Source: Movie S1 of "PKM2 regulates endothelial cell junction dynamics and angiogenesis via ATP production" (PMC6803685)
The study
The authors silence or inhibit PKM2 in human umbilical vein endothelial cells (HUVECs) and in mouse retina, and test what it does in cell junctions, migration and vessel sprouting.

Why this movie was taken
It belongs to the scratch assay, paired with a movie of PKM2 siRNA cells. The legend says these are HUVECs given control siRNA, but part of its wording fits the other condition, so the treatment is not fully certain. A confluent, serum-starved monolayer was scratched with a pipette tip, then given medium with 5% serum. Single phase-contrast panel, no fluorescent marker; the cell-free scratch is on the right in the first frame. One image every 20 min for 16 h (49 frames). The printed clock reads "min", but the legend gives it as hh:mm. Scale bar printed as 50 µm (the legend says 100 µm).

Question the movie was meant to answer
How do the cells in the sheet move after the scratch, in which direction, and do neighbours move together or separately?

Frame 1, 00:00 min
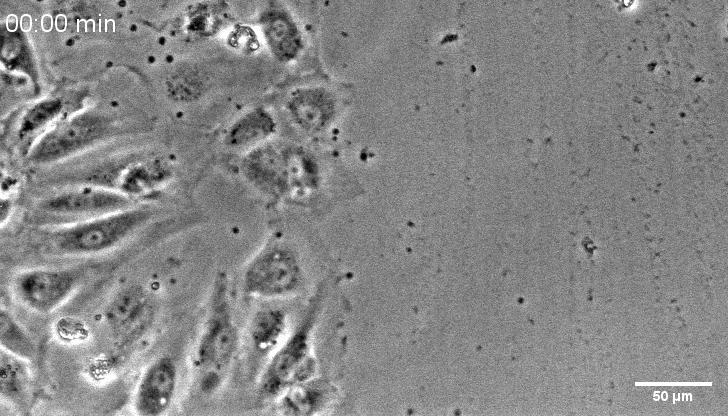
This is a sheet of human endothelial cells with a newly made free edge. In a confluent monolayer, VE-cadherin junctions tied to actin hold neighbours together, and contact restrains their movement. A scratch removes contact on one side. In other endothelial work, edge cells then push out Rac- and Arp2/3-driven lamellipodia toward the gap, grip the matrix through integrins and pull on followers through their junctions. Serum adds growth factors and lipids that promote motility. Endothelial cells make much of their ATP by glycolysis, so PKM2 could affect both protrusion and junction remodelling. The movie asks whether neighbours advance together or separately. The treatment is probably control siRNA, but that is not certain.

The sheet has not yet invaded the wound, which holds only small debris. Border cells are flattened, with nucleoli and granular cytoplasm visible, and a few extend thin, faint margins a short way into the gap. Polarity is mixed: several cells behind the edge are elongated toward the wound, while some lower ones lie more nearly parallel to it. Very thin lamellae seem to fill the pale area between cell bodies, though phase contrast cannot exclude small gaps there. A few bright, granular, rounded bodies are probably dying cells or remnants. Migration cannot be judged from one frame.

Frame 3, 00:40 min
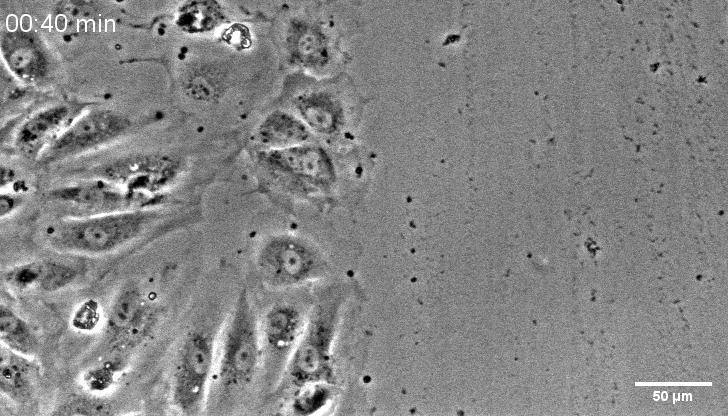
The border has begun moving into the wound, but the response is still shallow. The upper border cells and the neighbour just behind them shift wound-ward together, by more than the debris drifts, and end up packed more tightly. Several lower spindle cells also shift toward the gap, and one slides obliquely along the edge as it goes. Deeper elongated cells hardly advance. This gradient fits an edge-first start in which followers are recruited later through junctional pull, though direct sensing of the free edge or serum could also move them; tension is not visible here.

Faint, thin margins now extend slightly ahead of the upper border cells, suggesting early lamellipodia. Moving ruffle-like folds and a curved border in the pale area behind the edge strengthen the earlier reading that thin lamellae cover it. Meanwhile, a lower spindle cell's long process lengthened and then shortened, so protrusion is still exploratory. No cell has clearly broken away.

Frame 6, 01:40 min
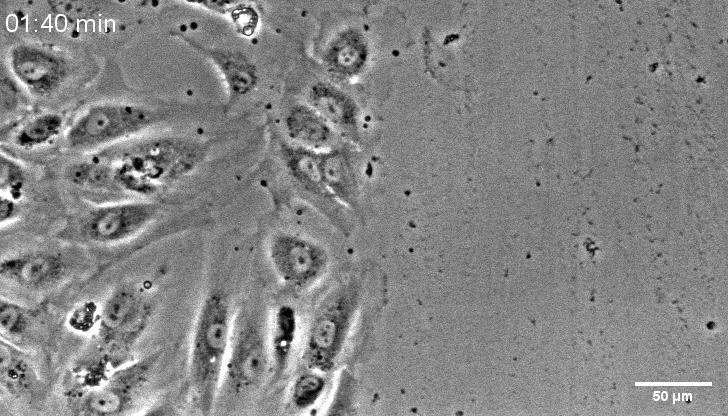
The upper border cells are now advancing as a loosely connected group, while the sheet behind them lags. The topmost cell's nucleus moves about 25 µm wound-ward in an hour; the cluster below moves less but keeps its neighbours. Cell bodies advance more than the faint front margin, suggesting actomyosin contraction is drawing them into lamellae laid down earlier.

The flat cell behind this group became compact between 01:00 and 01:20, left a thin tail and moved toward the edge. This fits rear retraction and following, although junctional pull remains a guess. The smooth area behind it could be thin lamella or a newly exposed gap.

Lower down, the outer spindle cells slide along the edge as well as toward it, and the border cell above them hardly moves, so direction is not shared along the whole edge. One spindle cell narrows and darkens; a deeper cell did so at 01:00 and then re-spread, so this need not mean death. No border cell has escaped alone.

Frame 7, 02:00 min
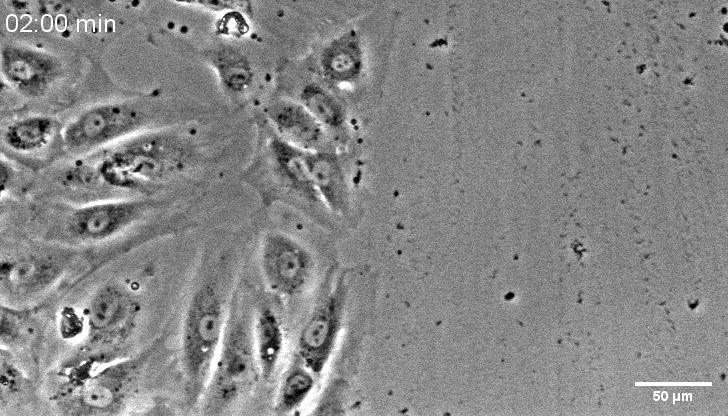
The edge cells keep advancing in this interval, but unevenly. Measured against the debris, the topmost cell's nucleus moves about 6 µm wound-ward and a similar distance along the edge toward the cluster below. That cluster stays in contact but hardly advances, so the group is not moving as a rigid unit. The flat cell behind draws in more of its tail and moves a similar distance, consistent with continued rear release; this need not be pulling by the leaders.

Lower down, the outer spindle cell edges wound-ward while the broad border cell above it holds its position. The thin, rounded margin that has spanned the space between that border cell and the upper cluster since about 01:00 is still there, a little farther back. It is probably a lamella exploring the space or keeping contact, and its persistence for an hour shows that it is more than a brief ruffle. The dark spindle cell has widened and its nucleus is visible again, so its compaction was at least partly reversible, arguing against death. Deeper cells mainly adjust position and shape, so the sheet has not yet joined a common advance.

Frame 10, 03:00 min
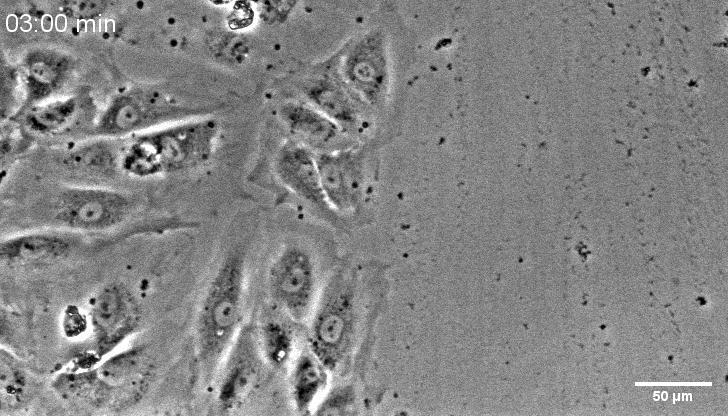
The advance now reaches deeper into the sheet, though neighbours still don't share one direction. Measured against the debris, the topmost border cell's nucleus moves steadily, about 13 µm wound-ward, and its close neighbours follow a shorter distance, with a thin margin along the group's front. Adjoining cells slide and reshape while staying in contact, as expected if junctions are remodelled rather than lost.

Well behind them, two parallel elongated cells each advance roughly 15 µm. The one carrying bright granular material shortens into a blunt-fronted body, probably by actomyosin contraction and rear release. Because the cell just below it drifts backward, a uniform pull from the leaders is unlikely; local cues or partial coupling fit better.

Lower down, the outer spindle cell widens behind a broad thin margin and moves about 5 µm wound-ward, suggesting a switch from sliding to spreading. The broad border cell above it instead slips along the edge, away from the upper group. The dark spindle cell narrows again, then shortens and stays compact, so its fate is less certain than I suggested.

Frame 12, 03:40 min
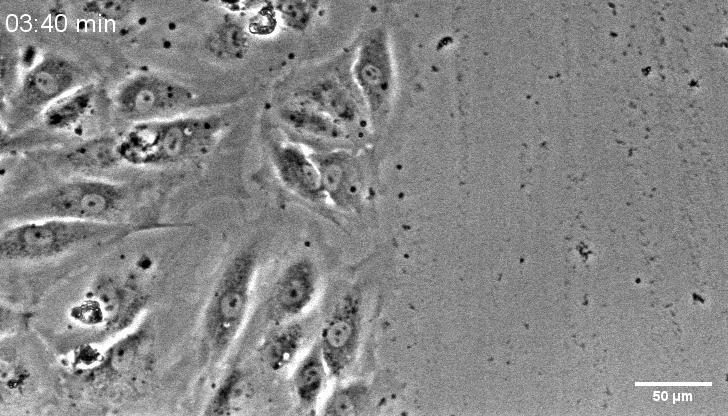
The sheet is remodelling more than it is advancing: most border nuclei move only about 5 µm wound-ward or less, and the thin front margin gains little. The topmost border cell narrows parallel to the edge, and a bright seam appears along its flank. The two cells behind it flatten as their own seam fades, so neighbours are probably trading contraction and spreading while staying in contact. The pair below hardly moves.

Farther back, the granular cell stops advancing and re-flattens, while the cell above it continues about 12 µm, obliquely wound-ward. Another deep cell, with a long process pointing at the wound, moves more along the edge than toward it. Its process tip holds while the base thins, so the process isn't simply towing the body forward.

Lower down, the broad border cell slips about 8 µm farther from the upper group, whereas the spindle cells on either side move wound-ward. Of the compact cells there, one re-spreads and another stays narrow with a visible nucleus, which favours shape cycling over death. Contact persists, but direction is still local.

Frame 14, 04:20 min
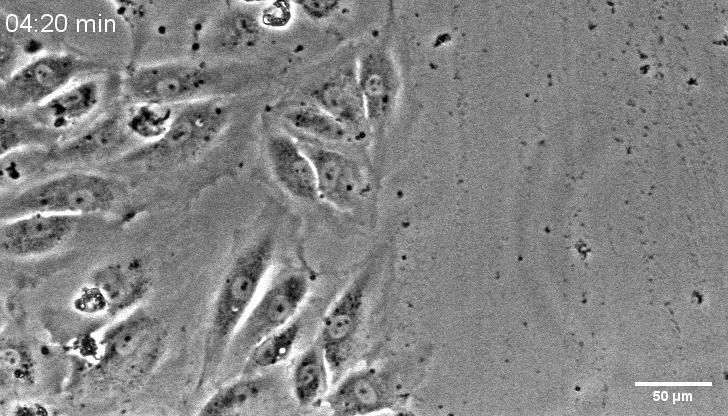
The sheet's neighbours are sliding past one another more than advancing together. In the lower group, the broad border cell's nucleus retreats about 9 µm from the wound and shifts away from the upper cluster, while the spindle cell beside it moves a similar distance the opposite way, so contact alone does not impose a shared direction. The lowest border cell behaves more like a leader: it advances about 14 µm behind a spreading lamella.

Deep cells also diverge. The long wound-pointing process holds until 04:00, then collapses to a small knot while its cell rounds into an oval, probably through adhesion release and contraction. That supports the view that it wasn't towing the body. The cell above drifts backward about 7 µm, yet the next pair up moves forward, roughly 17 µm for the leading one.

The topmost border cell mainly slides along its neighbours toward the cluster below, which barely moves. Their clear seams fit continued contact, though phase contrast cannot show junction strength.

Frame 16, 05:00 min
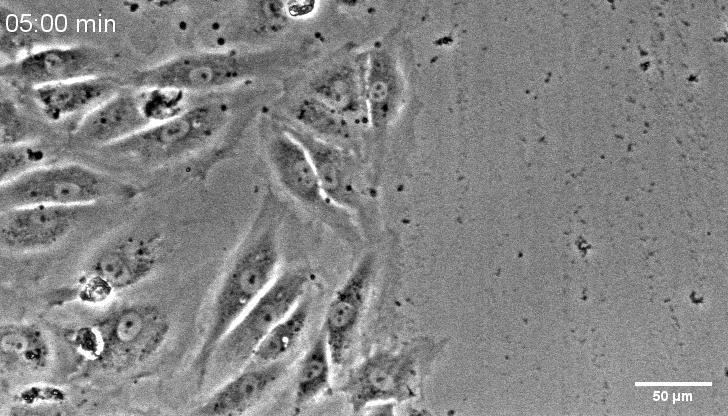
The sheet is still shearing internally, with individual cells advancing rather than a common front. The upper deep elongated cell is the clearest mover: its nucleus travels about 20 µm wound-ward between neighbours. The cell just beneath it slips back about 6 µm, and a bright seam lengthens along its flank. The granular body shifts toward the advancing cell's side of this seam, so it is more likely a remnant resting on or between cells than the lower cell's own contents.

At the wound, the lowest border cell pushes its jagged lamella about 10 µm outward, and its nucleus follows about 8 µm while also moving along the edge, consistent with protrusion followed by body contraction. The adjacent spindle cell slides about 7 µm toward the upper cluster, whose lower cell extends a tapered process toward it. This could re-establish contact across the pale space, but joining is not resolved. The topmost border cell gains only about 4 µm.

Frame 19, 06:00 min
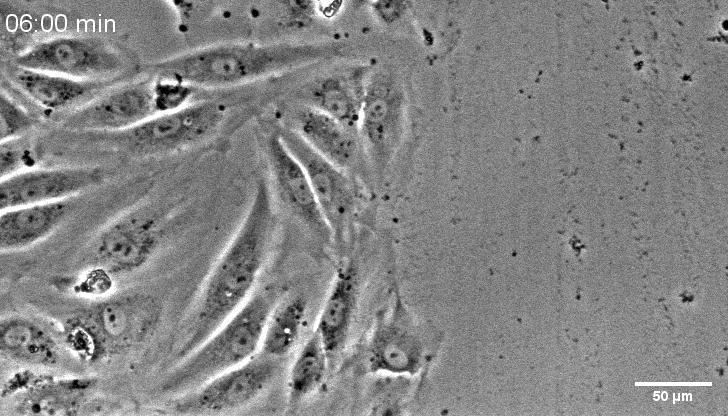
The sheet is exchanging positions and restoring contacts along its edge more than advancing as one front. Measured against the debris, the upper deep elongated cell keeps pushing forward, its nucleus gaining about 20 µm while its tapered front threads between neighbours toward the edge. The cell just beneath hardly advances, so this is still individual migration.

At the border, the topmost cell flattens as most of its flank seam fades, and slides about 12 µm along the edge. The pair below shifts similarly, bringing its tapered process to the spindle cell's tip. Contact across that gap is now likely, though a junction cannot be confirmed.

The lowest border cell's nucleus moves about 18 µm obliquely, wound-ward and toward this group, while its lamellar front scarcely gains. The body is catching up with earlier protrusion, probably by actomyosin contraction. The broad border cell that began at the wound is now behind the spindle cells: it slides roughly 20 µm backward and along the edge, past a small granular neighbour moving the other way. Their seam persists, which fits sliding with contact retained, so a cell that starts at the free edge does not necessarily keep that place.

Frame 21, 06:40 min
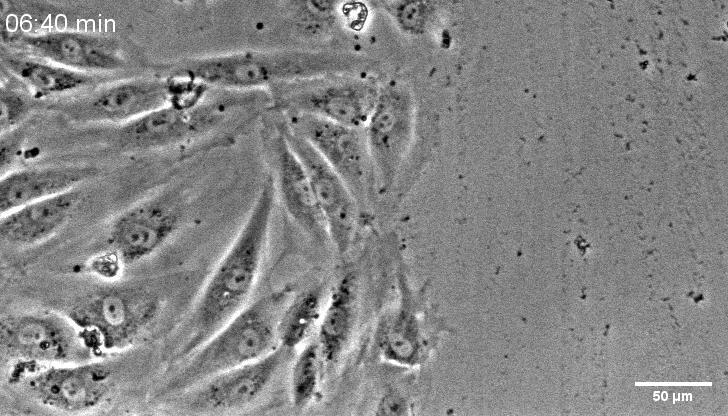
The sheet's clearest motion is still shear between neighbours, now deep in the tissue. Two parallel elongated cells far behind the edge slide apart: relative to the debris, the upper nucleus retreats about 11 µm while the lower advances about 6 µm. Their seam persists, suggesting continuous adhesion remodelling rather than separation. Nearby, an oval cell moves obliquely wound-ward by about 11 µm. The upper deep elongated cell slows to roughly 11 µm, and the two cells beneath slip back about 6 µm. The granular body follows the advancing cell, strengthening the remnant interpretation.

At the edge, a cell above the topmost border cell moves about 8 µm wound-ward; a debris clump ahead moves similarly, perhaps carried by a thin lamella. The topmost cell slides along the edge instead. The lowest border cell narrows, its lamella draws back slightly, and its nucleus shifts about 6 µm toward the upper group with almost no wound-ward gain, so its leader-like phase has paused.

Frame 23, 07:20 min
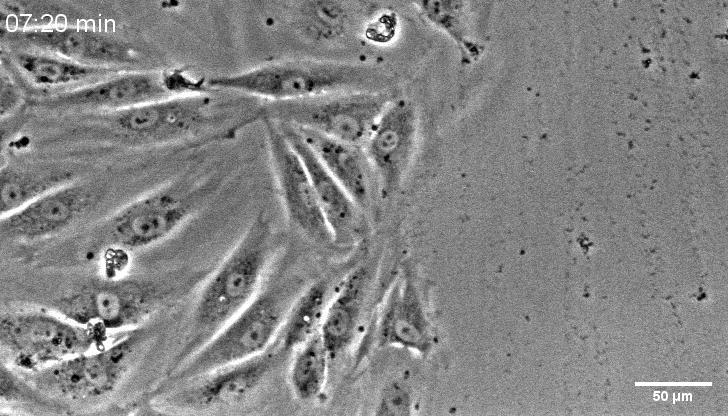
The sheet has shifted back to vigorous individual migration. The upper deep elongated cell, which had slowed, moves its nucleus about 27 µm toward the wound relative to the debris. Its rear draws out into a thin tail, probably through actomyosin contraction and adhesion release. The lower of the two cells beneath it slips back about 11 µm, so the shear between neighbours has grown. The granular body stays behind at the tail's end, so it does not consistently follow the advancing cell, but it still reads best as a remnant between cells.

The border cell at the top pushes a tapered front toward the wound, and the debris clump at its tip moves about 13 µm with it, consistent with the tip carrying it. A faint arc beyond this tip has no contact with the cell and is probably an out-of-focus floating object, so a broad lamella cannot be claimed. By contrast, the topmost cell of the cluster slides about 14 µm along the edge, and the lowest border cell moves 8 µm toward it, with little wound-ward gain. The compact cells behind the edge widen and show their nuclei again, which further supports reversible contraction.

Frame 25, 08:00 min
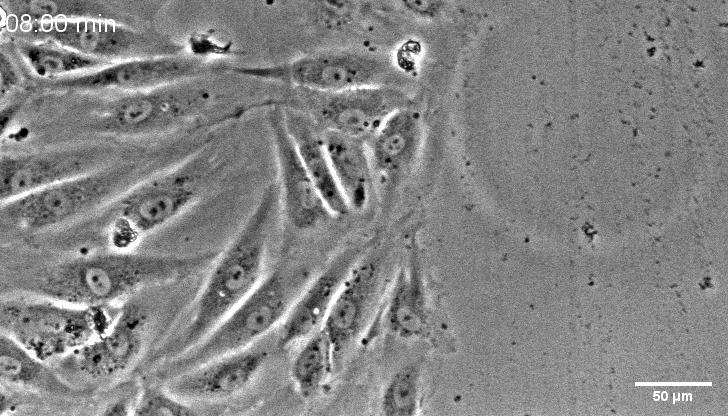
The sheet's shear continues while its front stalls. Relative to the debris, the upper deep elongated cell carries its nucleus another 23 µm toward the wound, drawing a long tail, while the neighbour beneath slips back about 7 µm. The granular body comes off the tail and shifts aside, which confirms it was not that cell's contents.

The same opposition appears far behind the edge. One cell's nucleus retreats about 9 µm as its wound-facing side stretches into a tapered process, while the lower neighbour moves about 17 µm obliquely forward. Front extension and body movement are thus uncoupled in the first cell, probably because its rear holds firm adhesions.

At the border, the topmost cluster cell slides about 10 µm along the edge without advancing, and the lowest border cell nearly stops. The cell above them has withdrawn its tapered front by 07:40, so its push into the wound was brief and did not become lasting leadership.

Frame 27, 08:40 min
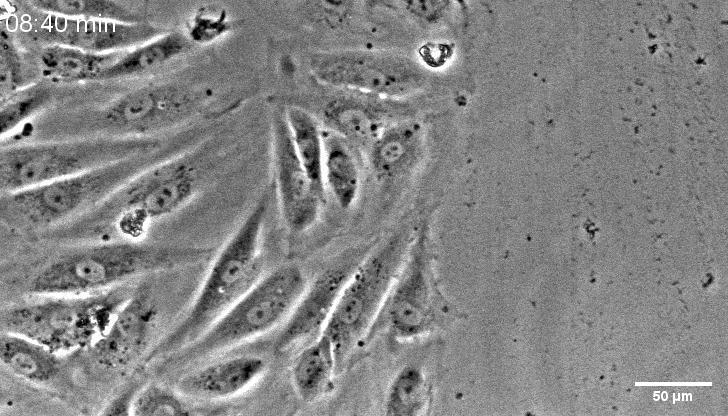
The upper deep elongated cell completes a stretch-and-release cycle that brings it close to the front. Its long tail is largely gone by 08:20, leaving a blunt rear and later a small dark knob that could be a remnant. Its nucleus gains about 25 µm toward the wound, faster after the release, as expected if rear adhesions had been holding back a contracting body. The debris clump ahead moves about 16 µm with it, so it is probably pushed or carried.

The cell that had tapered toward this tail shortens its front, yet its nucleus moves about 16 µm wound-ward and sideways away from the leader's path. It therefore isn't simply being towed. The neighbour directly beneath the leader barely moves, so their sliding continues along a beaded seam.

The topmost cluster cell still slides along the edge, and one compact neighbour contracts into an oval. The lowest border cell draws in its jagged lower lamella without advancing. Progress remains individual and local.

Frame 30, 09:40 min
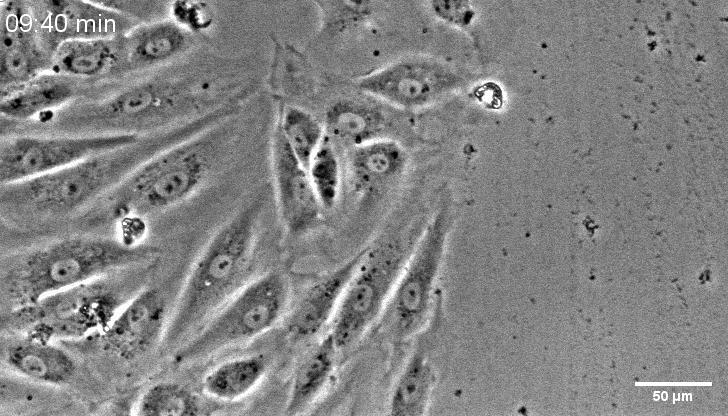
The leading cell keeps migrating steadily without drawing its neighbours along. Its nucleus moves about 24 µm wound-ward relative to the debris, its rear advances farther, and the blunt body becomes a spindle tapering to the front. The debris clump ends at its tip but travels a different path, so attachment is probably loose. The flat cell directly beneath hardly moves, and their beaded seam is no longer evident. The next border cell draws into a compact body and retreats roughly 8 µm, arguing against a shared forward pull.

The lowest border cell changes mode: its broad jagged margin is lost as it narrows parallel to the edge, and its nucleus slides about 10 µm toward the upper group but only 4 µm wound-ward. This probably reflects repolarisation along the edge.

Deep in the sheet, a cell shortens its long wound-pointing process while its nucleus retreats about 15 µm, mostly in the last 20 minutes. Its front adhesions probably released before its rear, so a wound-pointing process does not commit a cell to advance.

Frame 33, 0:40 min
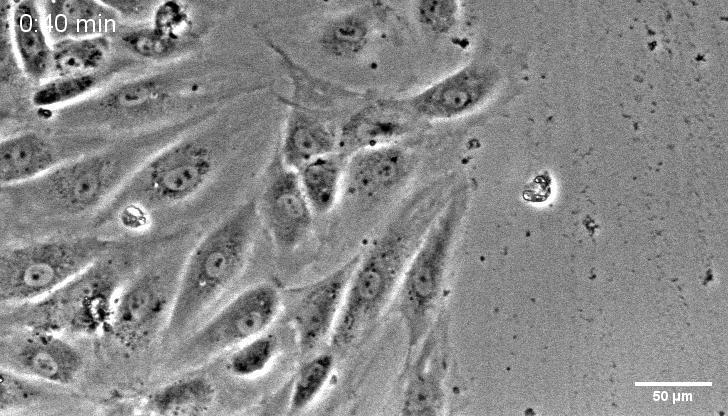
The leading cell still outpaces its neighbours, but the lower edge now shows local coordination. By 10:40 (the clock's first digit is lost), the leader's nucleus has gained about 29 µm wound-ward, fastest in the middle of the interval. The debris clump leaves its tip and moves off alone, confirming loose attachment. Behind it, a flat cell's nucleus moves about 18 µm along the edge, mostly later, suggesting that vacated space is filled from the side.

The cell beneath the leader advances about 8 µm. The next border cell re-flattens without advancing, so its compaction was reversible.

The lowest border cell and its parallel spindle neighbour move obliquely together, 10–13 µm, and the border cell extends its tip roughly 20 µm. Shared alignment probably guides them, though junctional coupling could contribute.

Deep cells stay uncoordinated: the one that shortened its process retreats another 17 µm, while another above it advances about 11 µm.

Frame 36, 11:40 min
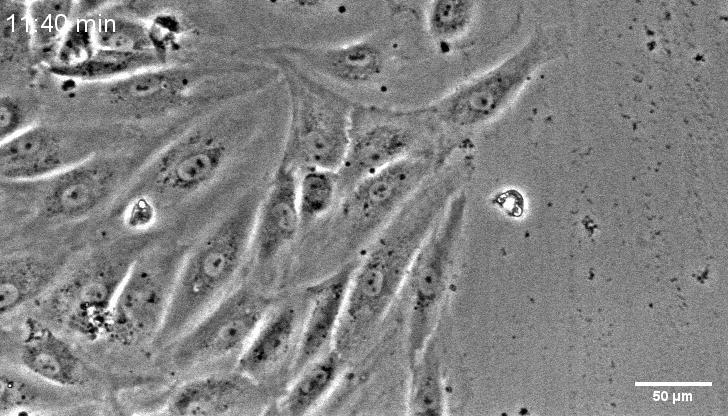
The sheet is advancing through its leader while the cells around it rearrange sideways. Relative to the debris, the leader's nucleus gains about 18 µm wound-ward, slower than before, as its blunt front draws into a long taper angled away from the group. The flat cell behind it keeps moving, about 16 µm along the edge and 9 µm wound-ward, strengthening the idea that vacated space fills from the side. Below it, a cluster cell spreads under a now smooth, curved border, and a beaded seam appears with its neighbour.

The lower pair's joint advance has faded: the border cell's nucleus gains only about 5 µm and its tip draws back, so that coordination was brief.

Just behind, the compact dark cell elongates and moves about 13 µm wound-ward while the flattening cell alongside slips back about 11 µm, again probably by junction remodelling. One far-back cell retreats roughly 18 µm as another advances about 10 µm, so local shear still dominates.

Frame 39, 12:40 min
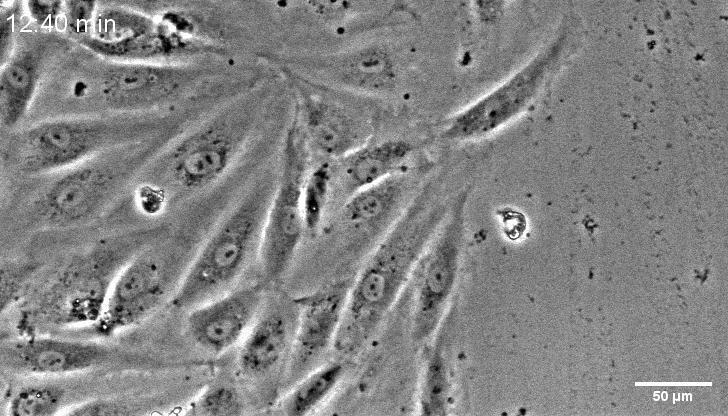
The leader is now reaching forward more than it moves its body. Its nucleus gains only about 8 µm wound-ward, less than before, and slides a similar distance along the edge, while its tapered front extends roughly 15 µm. The body narrows and its rear tether to the group thins, which fits contraction against adhesions that have not fully released; the tether could also be a stretched neighbour contact. The flat cell behind follows by about 8 µm.

In the cluster, the beaded seam shortens and is largely gone by 12:40, and the small oval cell narrows into a dark spindle. One cell behind the lower border instead re-spreads, so contraction still cycles locally. The lower border cell advances about 6 µm, but its parallel neighbour hardly moves.

Far back, one cell moves about 20 µm wound-ward past a stationary neighbour. Another, lower down, sharpens a long process toward the wound while its nucleus barely moves, again separating protrusion from advance. The sheet remains in contact but poorly coordinated.

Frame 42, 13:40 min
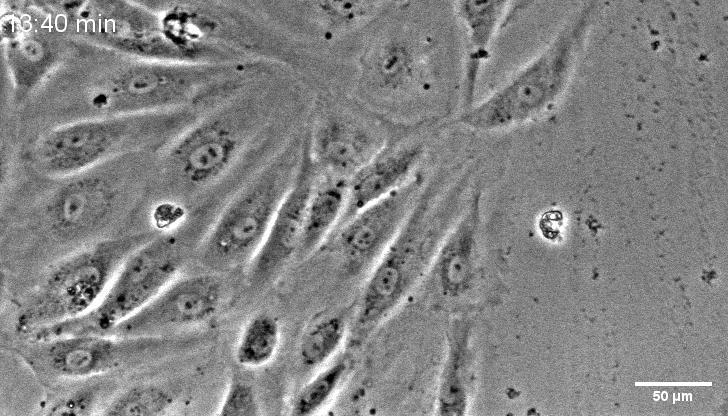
The leader resumes body migration as neighbours reorganise around its rear. Relative to the debris, its nucleus gains about 21 µm wound-ward, faster in the last 20 minutes, while its body widens and re-flattens, as expected when contraction hauls it into the front it had extended. Its rear advances less, so it stays tethered. The flat cell behind follows about 10 µm and spreads a rounded, scalloped margin, probably a lamella filling vacated space. A cell above abruptly narrows, leaving a long process to the leader's tail and perhaps opening a gap between them.

The lower border cell advances about 10 µm and its parallel neighbour about 6 µm, so they are partly coordinated again.

Behind the edge, the dark spindle re-spreads and shows its nucleus, confirming reversible compaction. The former broad border cell, now well inside the sheet, retreats roughly 22 µm. Its neighbour rounds up with a bright halo by 13:20 and stays compact. This is the cell that was dark and narrow at about 11:00 and had since re-spread, so a second bout of contraction, perhaps after losing contact with the retreating cell, is the likeliest reading; mitotic rounding or early death remain possible.

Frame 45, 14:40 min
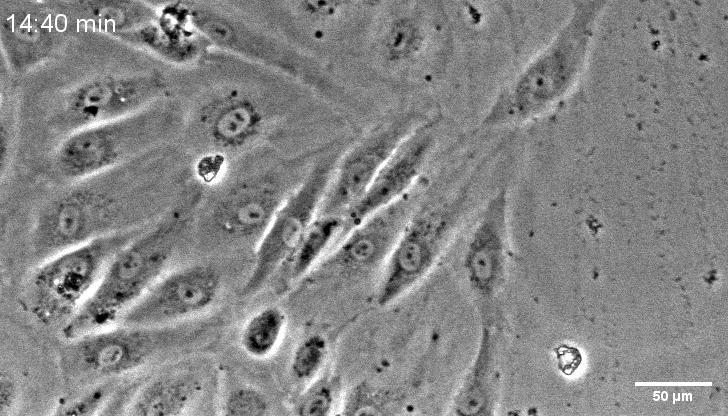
The leader loses its rear tether while the lower edge makes its clearest joint advance. By 14:00 the leader's tail has shortened by at least 20 µm, and the long process of the cell above has also gone, so a shared attachment probably gave way. The separation is not final: at 14:20 the cell above sends a new curved process to the leader's flank, which is withdrawn by 14:40 as the leader's rear tapers back toward the sheet. The leader's nucleus gains about 8 µm wound-ward, mostly during the first release, then stalls: freeing the rear lets the body move but doesn't sustain advance. The flat cell behind slides about 15 µm along the edge toward the vacated space, whereas the cluster cell below slides a similar distance the opposite way and narrows.

The lower border cell and its parallel neighbour gain about 16 and 13 µm wound-ward, faster after 14:00, and the border cell beneath shifts forward too. The cell directly behind stays back, so coordination runs along the edge rather than into the sheet.

The haloed cell remains compact without dividing or visibly blebbing, favouring contraction, though arrested mitosis or early death isn't excluded.

